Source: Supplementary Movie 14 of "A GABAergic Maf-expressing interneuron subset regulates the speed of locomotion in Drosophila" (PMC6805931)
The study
The authors study neurons of the Drosophila larval nerve cord that express the transcription factor Traffic Jam (TJ). They switch on chosen subsets of these neurons with the heat-activated channel TrpA1 and examine larval posture and movement.

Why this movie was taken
It is the control for a test of GABAergic TJ neurons. One third-instar (L3) larva carries LexAop>Stop>dTrpA1 and TJ-Flp but no LexA driver, so TrpA1 should not be expressed. It is filmed at 23 °C and at 31 °C, the temperature used to activate TrpA1; title cards give genotype, stage and temperature (the first reads 23 °C). The view is greyscale with no fluorescent marker; the larva is the pale body on a dark background. In the manual locomotion assay, larvae were placed on grape-juice agar plates, watched under a binocular microscope and warmed on a hot plate; this movie probably shows that set-up, but the paper does not say so. Frame interval, playback speed and scale are not given.

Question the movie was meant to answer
How does a control larva move and hold its body at 23 °C and at 31 °C, and does anything differ between the two temperatures?

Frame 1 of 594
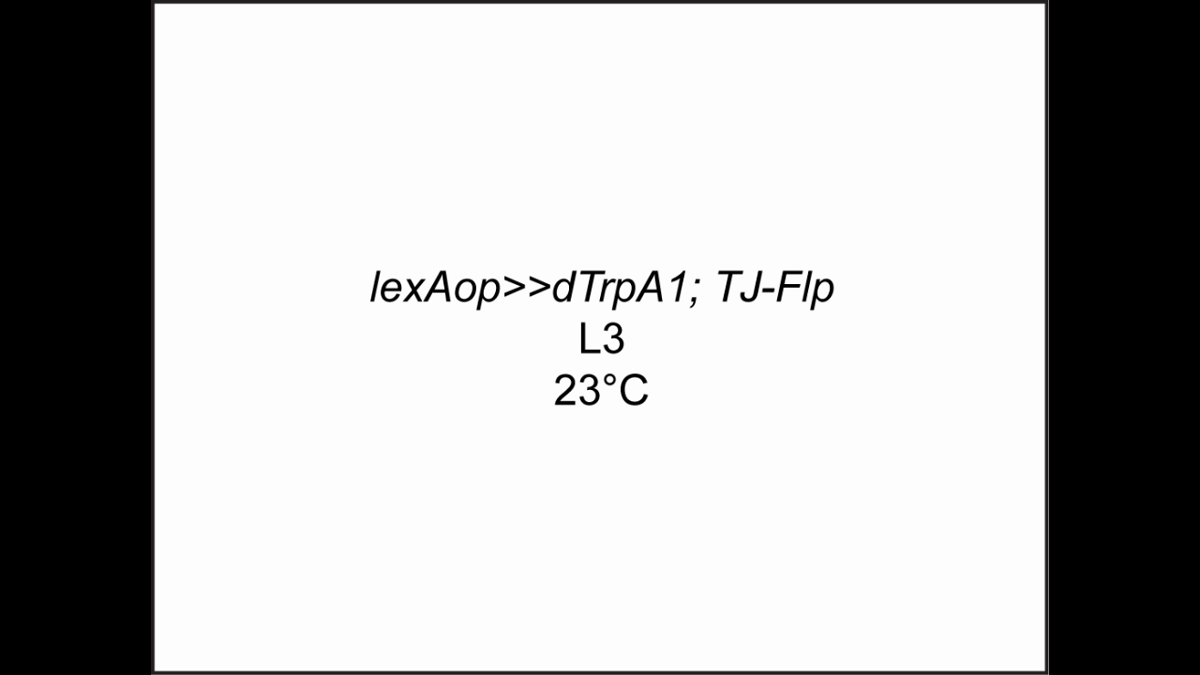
The system is the crawling circuit of a third-instar Drosophila larva. In each segment, motor neurons of the nerve cord drive body-wall muscles that squeeze a fluid-filled body. From other work, forward crawling comes from contraction waves that travel from tail to head, as excitatory and inhibitory premotor interneurons, many of them GABAergic or glutamatergic, time each segment and proprioceptors report its contraction. Turning uses asymmetric contraction of the anterior segments, and balanced dorsal and ventral muscle tone keeps the body flat.

The parent experiment asks what happens when GABAergic TJ neurons are forced to fire. TrpA1 is a cation channel that opens with warmth and depolarises any neuron carrying it. Here TJ-Flp can remove the stop cassette in TJ cells, but without a LexA driver nothing should transcribe the channel. This larva therefore tests whether heat itself, or leaky TrpA1 expression, alters behaviour. Its native thermosensory neurons remain, so some response to 31 °C, such as faster crawling or more turning, would not be surprising.

The opening card gives genotype, L3 stage and 23 °C, a temperature at which TrpA1 should be largely closed anyway. No larva is visible yet, so its posture and movement cannot be judged; the coming sequence should supply the baseline.

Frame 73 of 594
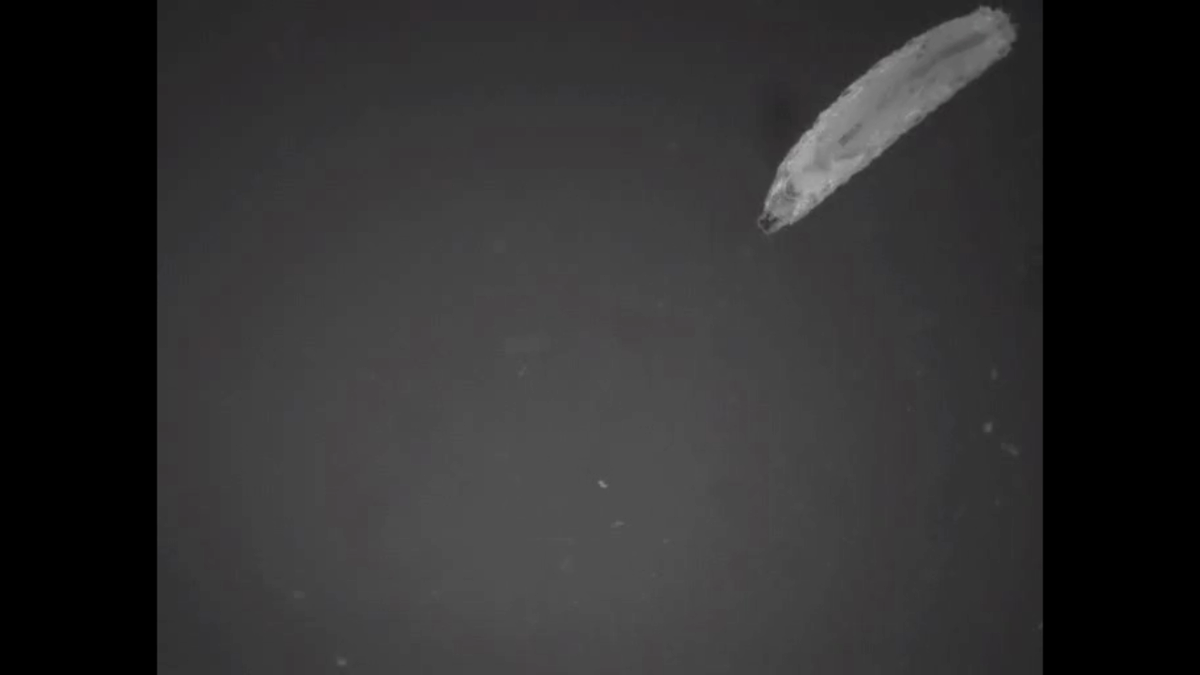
At 23 °C the control larva holds an extended, almost straight posture, with its muscle tone apparently well balanced along the body and between left and right. The tapered end carries dark structures, probably the mouth hooks and the head skeleton around them, so this is the head; it points into the open field while the blunt tail trails behind. The body shows only a very gentle curve, with no sharp head bend and no obvious curling toward the belly or back. That fits a nerve cord in which no TJ neurons are being forced to fire, as expected without a LexA driver.

The pale interior is probably mostly fat body, and the dark streaks are probably gut contents. Because this is the first view of the animal, it shows posture but not movement: an extended body could belong to a larva between peristaltic waves or one simply pausing. Whether waves travel from tail to head must come from the next frames.

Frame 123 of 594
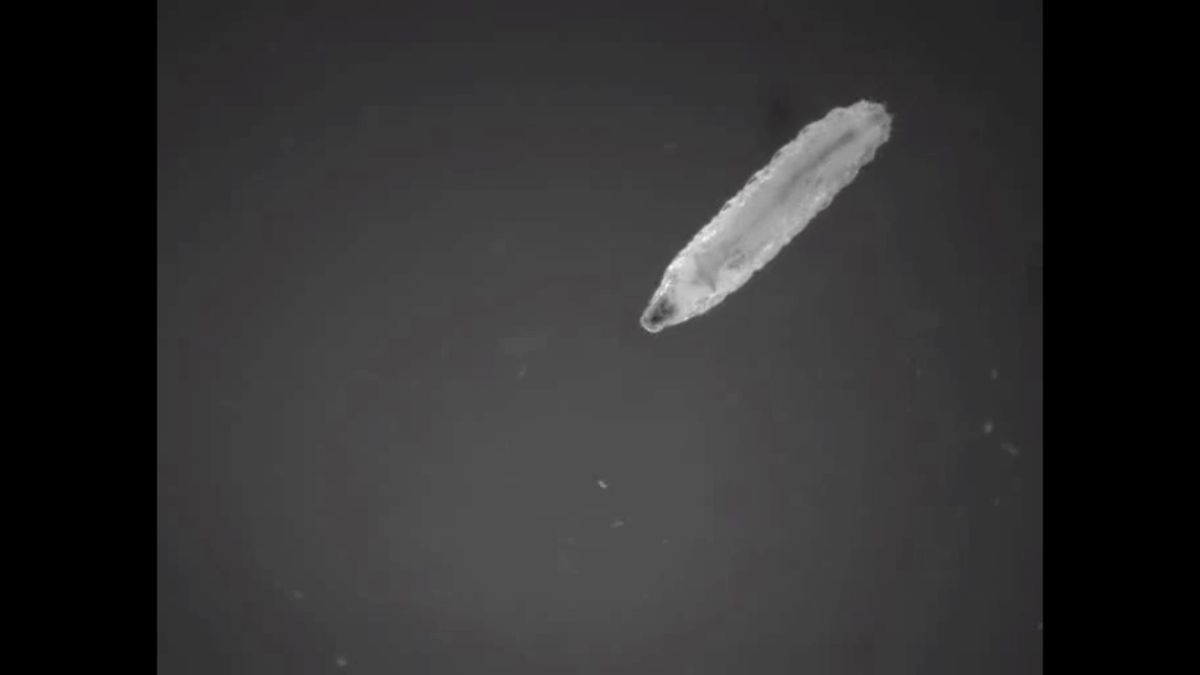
The control larva is crawling forward at 23 °C, so its locomotor circuit is producing repeated, coordinated strides. Head and tail have both advanced along the body axis by about half a body length in two strides and the start of a third, with almost no change of heading and no sharp bend or curl. In each stride the tail and the interior of the body slide forward together, and the blunt head is thrust out near the end of that slide. The head then draws back slightly and re-extends with its mouthparts at the tip, probably as the mouth hooks take a new grip, so it lengthens twice in each stride.

While both ends then hold, a zone of moving, folded body wall passes from tail to head, taking most of the cycle. Motor neurons are therefore probably firing segment by segment in that order, although single segments cannot be counted. The interior moving with both ends, ahead of the body wall between them, fits the piston-like coupling of head and tail used in models of larval crawling (PMC9199175). The straight path suggests balanced left and right drive. This settles the earlier doubt about a pausing animal and gives the baseline for 31 °C.

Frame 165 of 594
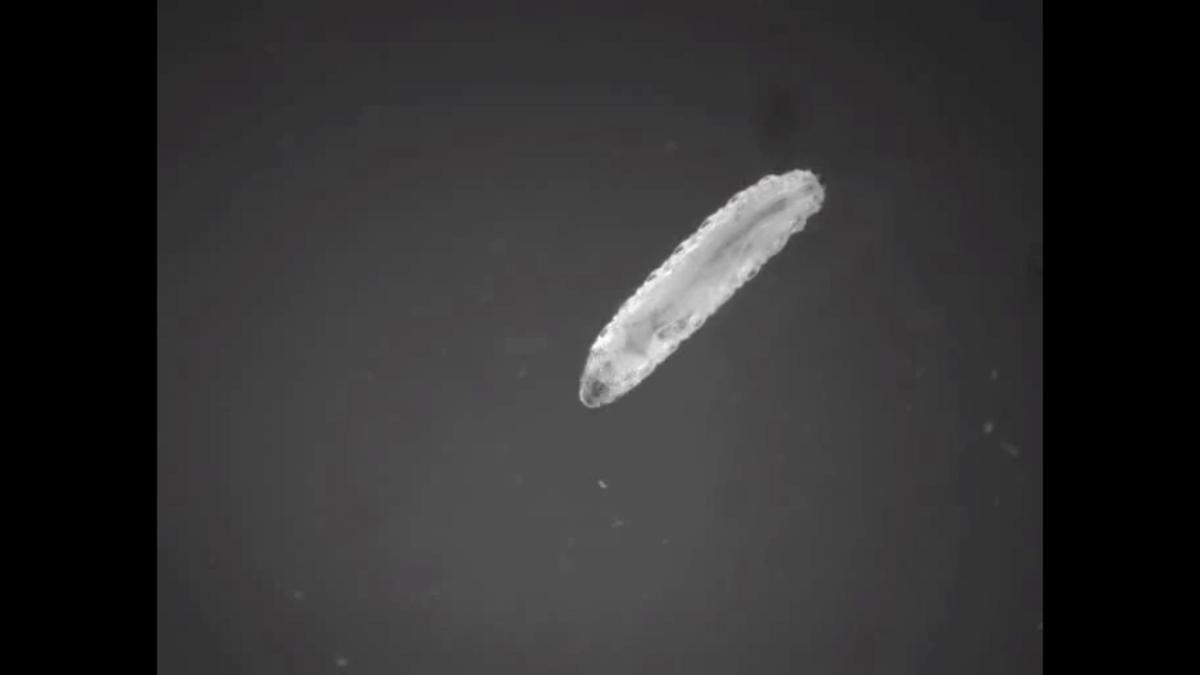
The control larva keeps crawling at 23 °C, and its crawling circuit repeats the same stride about twice, carrying the body forward by roughly a third of its length. The order within each stride is now clearer. The tail, tucked in and rounded, starts forward with a blunt head; the head is then thrust out narrow, draws back blunt for a few frames, and re-extends its dark mouthparts to the tip while the tail end spreads its small projections and holds. During that hold, motion and folding of the body wall travel from the rear flanks toward the front, as expected of a contraction wave, while the mouth hooks probably grip the surface; the grip itself is not resolved.

In the second stride, the re-extending head comes out turned to one side, about 15° off the line of the rear, and this shallow curve lasts until the next tail advance begins. This suggests a small left–right difference in anterior muscle drive, ordinary steering rather than the strong bending or curling that would signal disturbed posture.

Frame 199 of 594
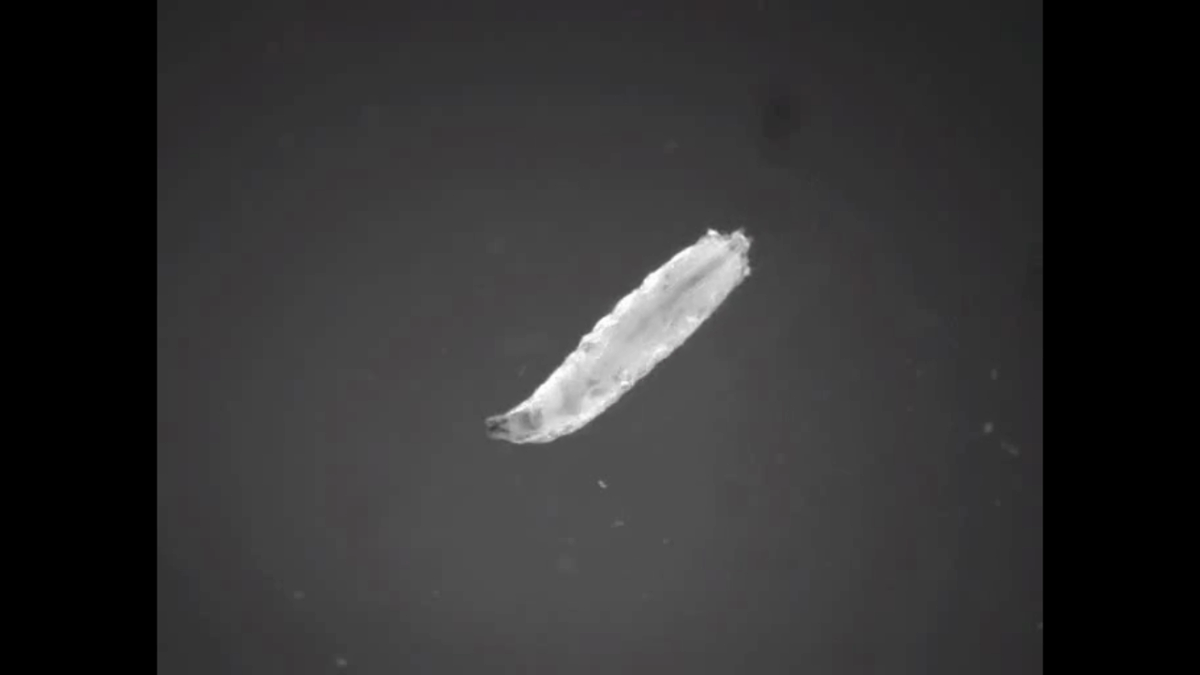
The control larva keeps crawling at 23 °C and now steers while it strides, so its circuit can bend the front without stopping the rhythm behind. Two more strides carry it forward by roughly a quarter of its length. As the head is thrust out in the first, the earlier shallow curve disappears. In the second, the launching head swings to the other side, draws back slightly, and re-extends on the new line, about 20° off the rear half, which keeps its old course. Motor drive is probably stronger on the inner side of the anterior segments, with the rear still driven evenly.

The contraction wave continues through the bend: after the second step, folds along one flank are clearest near the tail, then farther forward, then near mid-body. This fits segments shortening in tail-to-head order, though single segments cannot be followed. The bend is confined to the front, so the baseline should include clear course corrections as well as straight runs.

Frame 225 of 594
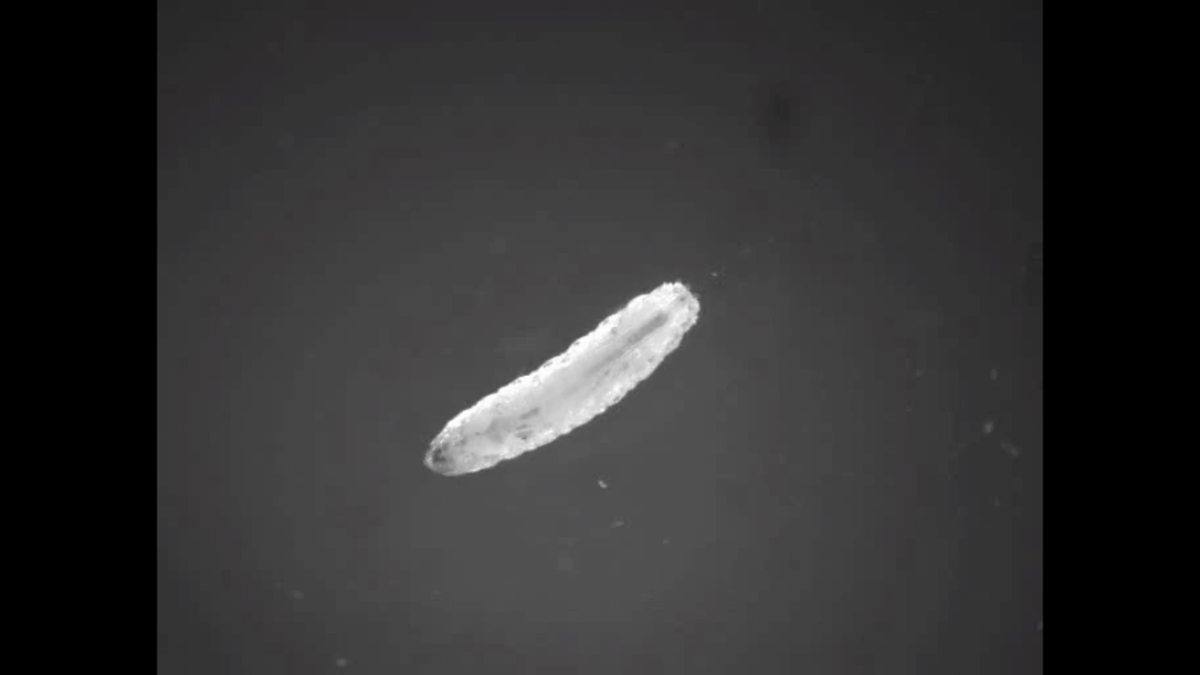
The control larva keeps striding at 23 °C and brings its body onto the new heading, so the steering of the last interval becomes a small, lasting course change. It completes one stride and begins another, gaining a little under a quarter of a body length. The head and tail move forward, the head draws back and re-extends to a point, and both ends then hold. During that hold, folds along one flank are clearest near the tail, then farther forward, then around mid-body, again a tail-to-head contraction wave.

The next stride starts with the tail rounding up and advancing while the head blunts but its tip barely moves, leaving the body about a twentieth shorter. The tail clearly leads here. Body-wall motion has only just reached the front segments at that moment, so they are probably still contracting before the head is thrust out. The sharp front bend has spread into a longer, shallower arc, but the front stays roughly 15° off the line of the rear until the last few frames. Left–right drive therefore probably evens out only gradually, over about a stride and a half.

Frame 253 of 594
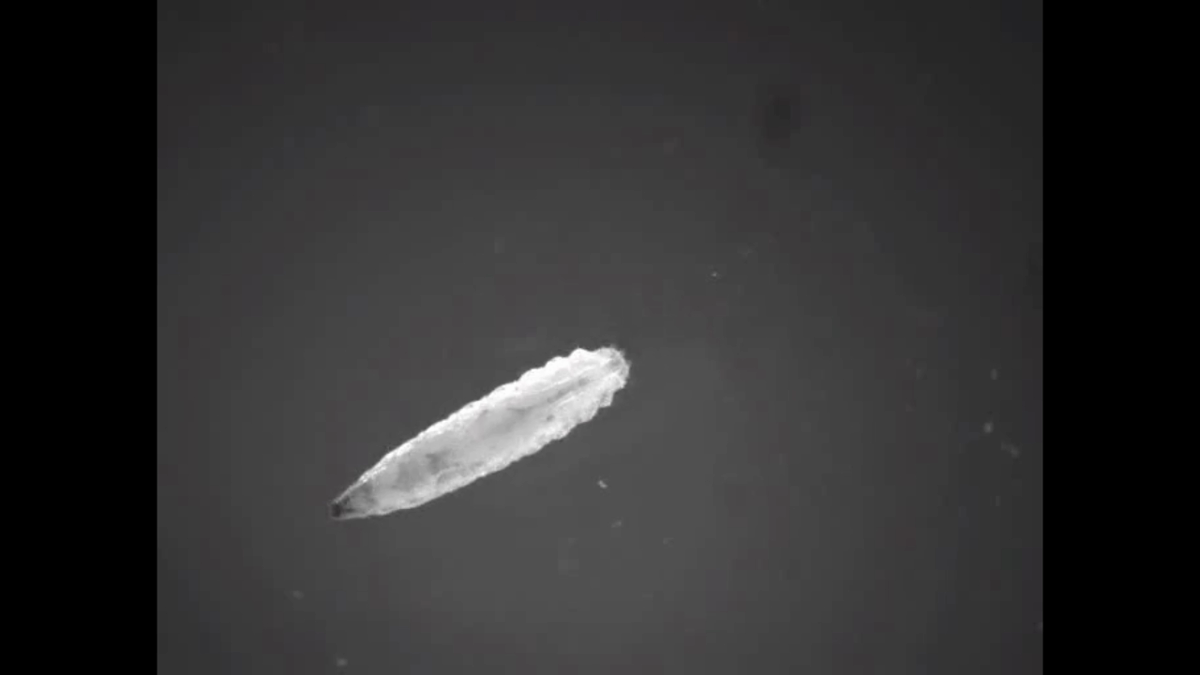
The control larva keeps striding at 23 °C, and one full cycle of its crawling rhythm can now be followed. It finishes the stride begun earlier and makes another, advancing about 0.3 of its length in all, or roughly a sixth per stride.

As the first stride finishes, the head is thrust out briefly toward the side opposite the arc, comes back into line within a few frames, and the shallow arc is gone. Left–right drive has therefore probably evened out through a short counter-swing of the head. The head next draws back blunt and re-extends, then blunts and re-extends once more during the hold, probably as the mouth hooks adjust their grip, with little net gain.

Meanwhile the tail holds and folds bunch beside it, then lie farther forward as the rear flank smooths. When body-wall motion reaches the front, the tail draws in and starts forward, both ends advance, and folds reappear near the tail. This supports a tail-to-head wave and suggests that the next cycle starts about when the wave reaches the head, though individual segments remain unresolved.

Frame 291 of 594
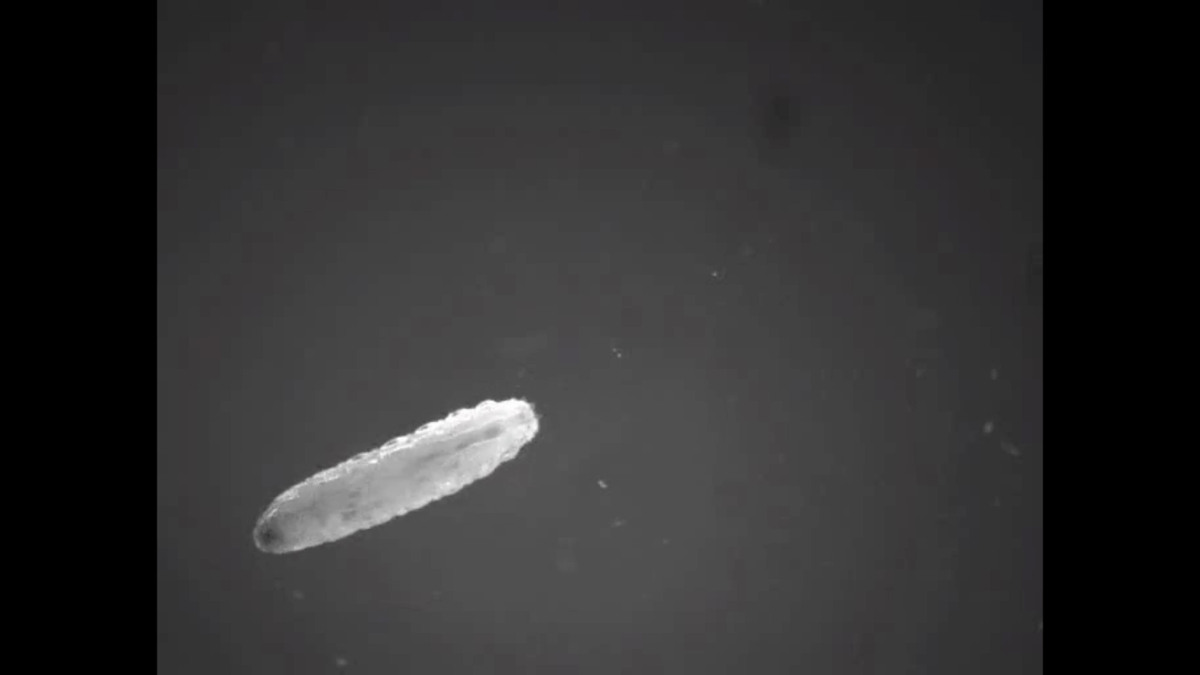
The control larva keeps crawling almost straight at 23 °C, and its locomotor circuit proves regular: one full stride and the start of the next carry it forward by about a quarter of its length. Matching stages recur roughly every 20 movie frames, a useful yardstick for 31 °C if both parts play at the same speed.

Each hold shows the same sequence. Flank folds lie near the tail, then toward mid-body, while the narrowed head pushes its mouthparts to the tip. Pale lengthwise lines, probably the dorsal tracheal trunks, look straighter just after the advance and wavier near mid-body later in the hold. Shortening segments would buckle these passive tubes, so they give independent support for a tail-to-head wave.

At the end the tail moves well forward while the blunt head barely advances, shortening the body. Tail-first starts therefore recur, probably because tail contraction begins before the front segments relax.

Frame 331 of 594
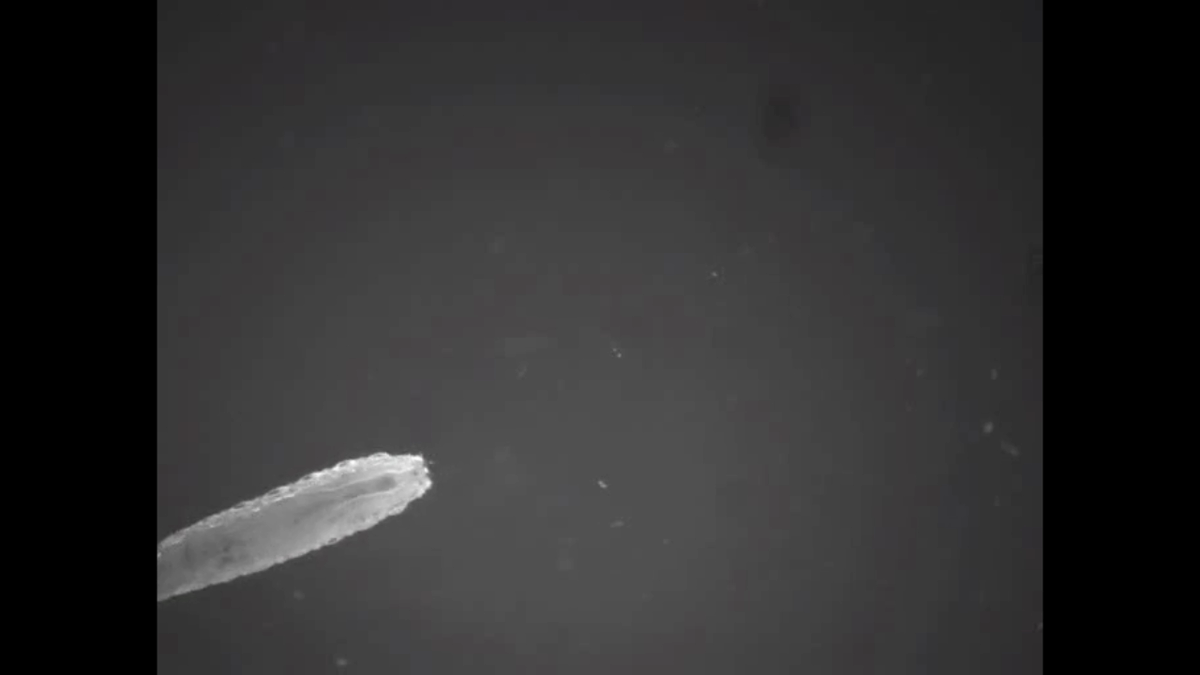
The control larva completes two more cycles of its crawling rhythm at 23 °C, and the tail gains about a third of a body length along a nearly unchanged heading. Matching stages again recur about 20 movie frames apart, so the rhythm is steady.

The first cycle shows what follows a tail-first start: the head shoots forward about twice as far as the tail and narrows to a point, lengthening the body by roughly a tenth. Both ends then nearly hold, before the tail advances more than the head and shortens the body again. Probably the rear contraction drives body fluid and gut forward while the front segments relax, letting the head extend. In both cycles a flank fold bulges just ahead of the tail after the advance and then flattens, as expected if that segment shortens and relaxes while the wave moves on.

The head has now crawled out of view, so the last cycle is read from the rear, and head bending can no longer be judged.

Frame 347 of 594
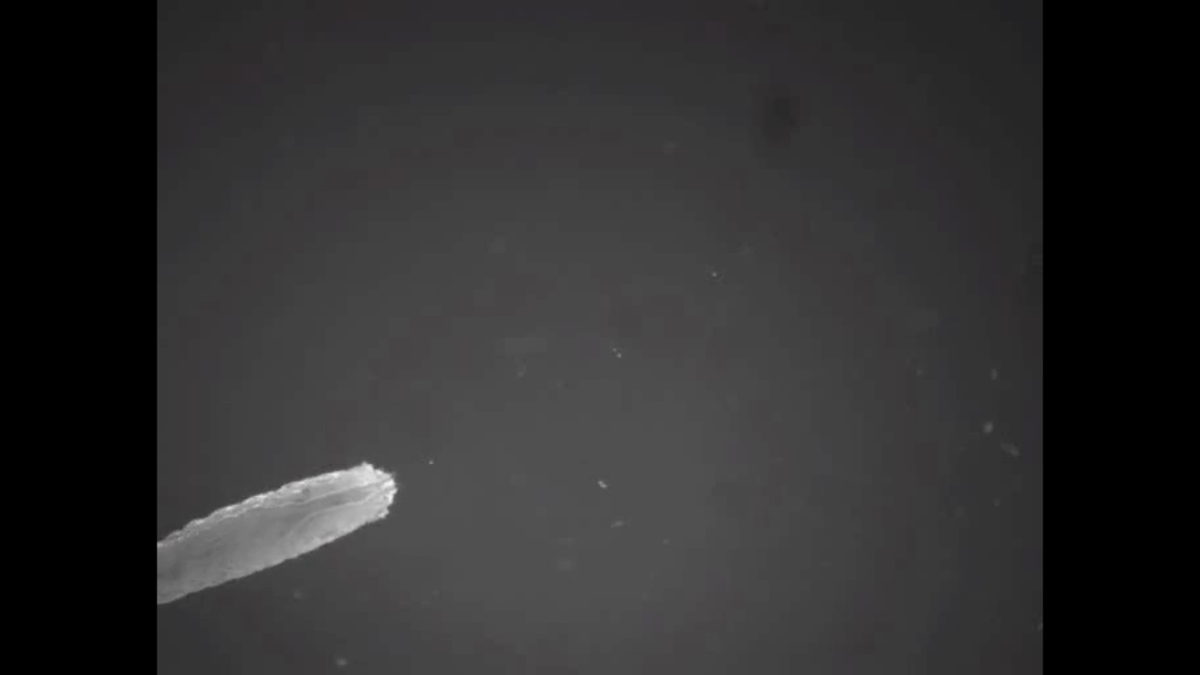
The control larva carries one crawling cycle through its quick tail advance and into the hold at 23 °C, so the rear of the locomotor circuit keeps its rhythm even though the head is out of view. The tail gains roughly a tenth of a body length, nearly all in the first five movie frames, and then stays almost still for about ten. The advance is thus a short burst, probably strong contraction of the last segments, followed by a longer phase while the wave passes through the body ahead.

That wave is clear here: flank folds bunch just ahead of the rounded tail, then bulge farther forward and flatten as the rear flank smooths and the tail spreads its projections. A line that is probably a tracheal trunk bends in the rear and then straightens, consistent with those segments shortening and relengthening as their muscles relax. The spread tail probably anchors the rear meanwhile. No new tail advance has begun, which fits the roughly 20-frame cycle.

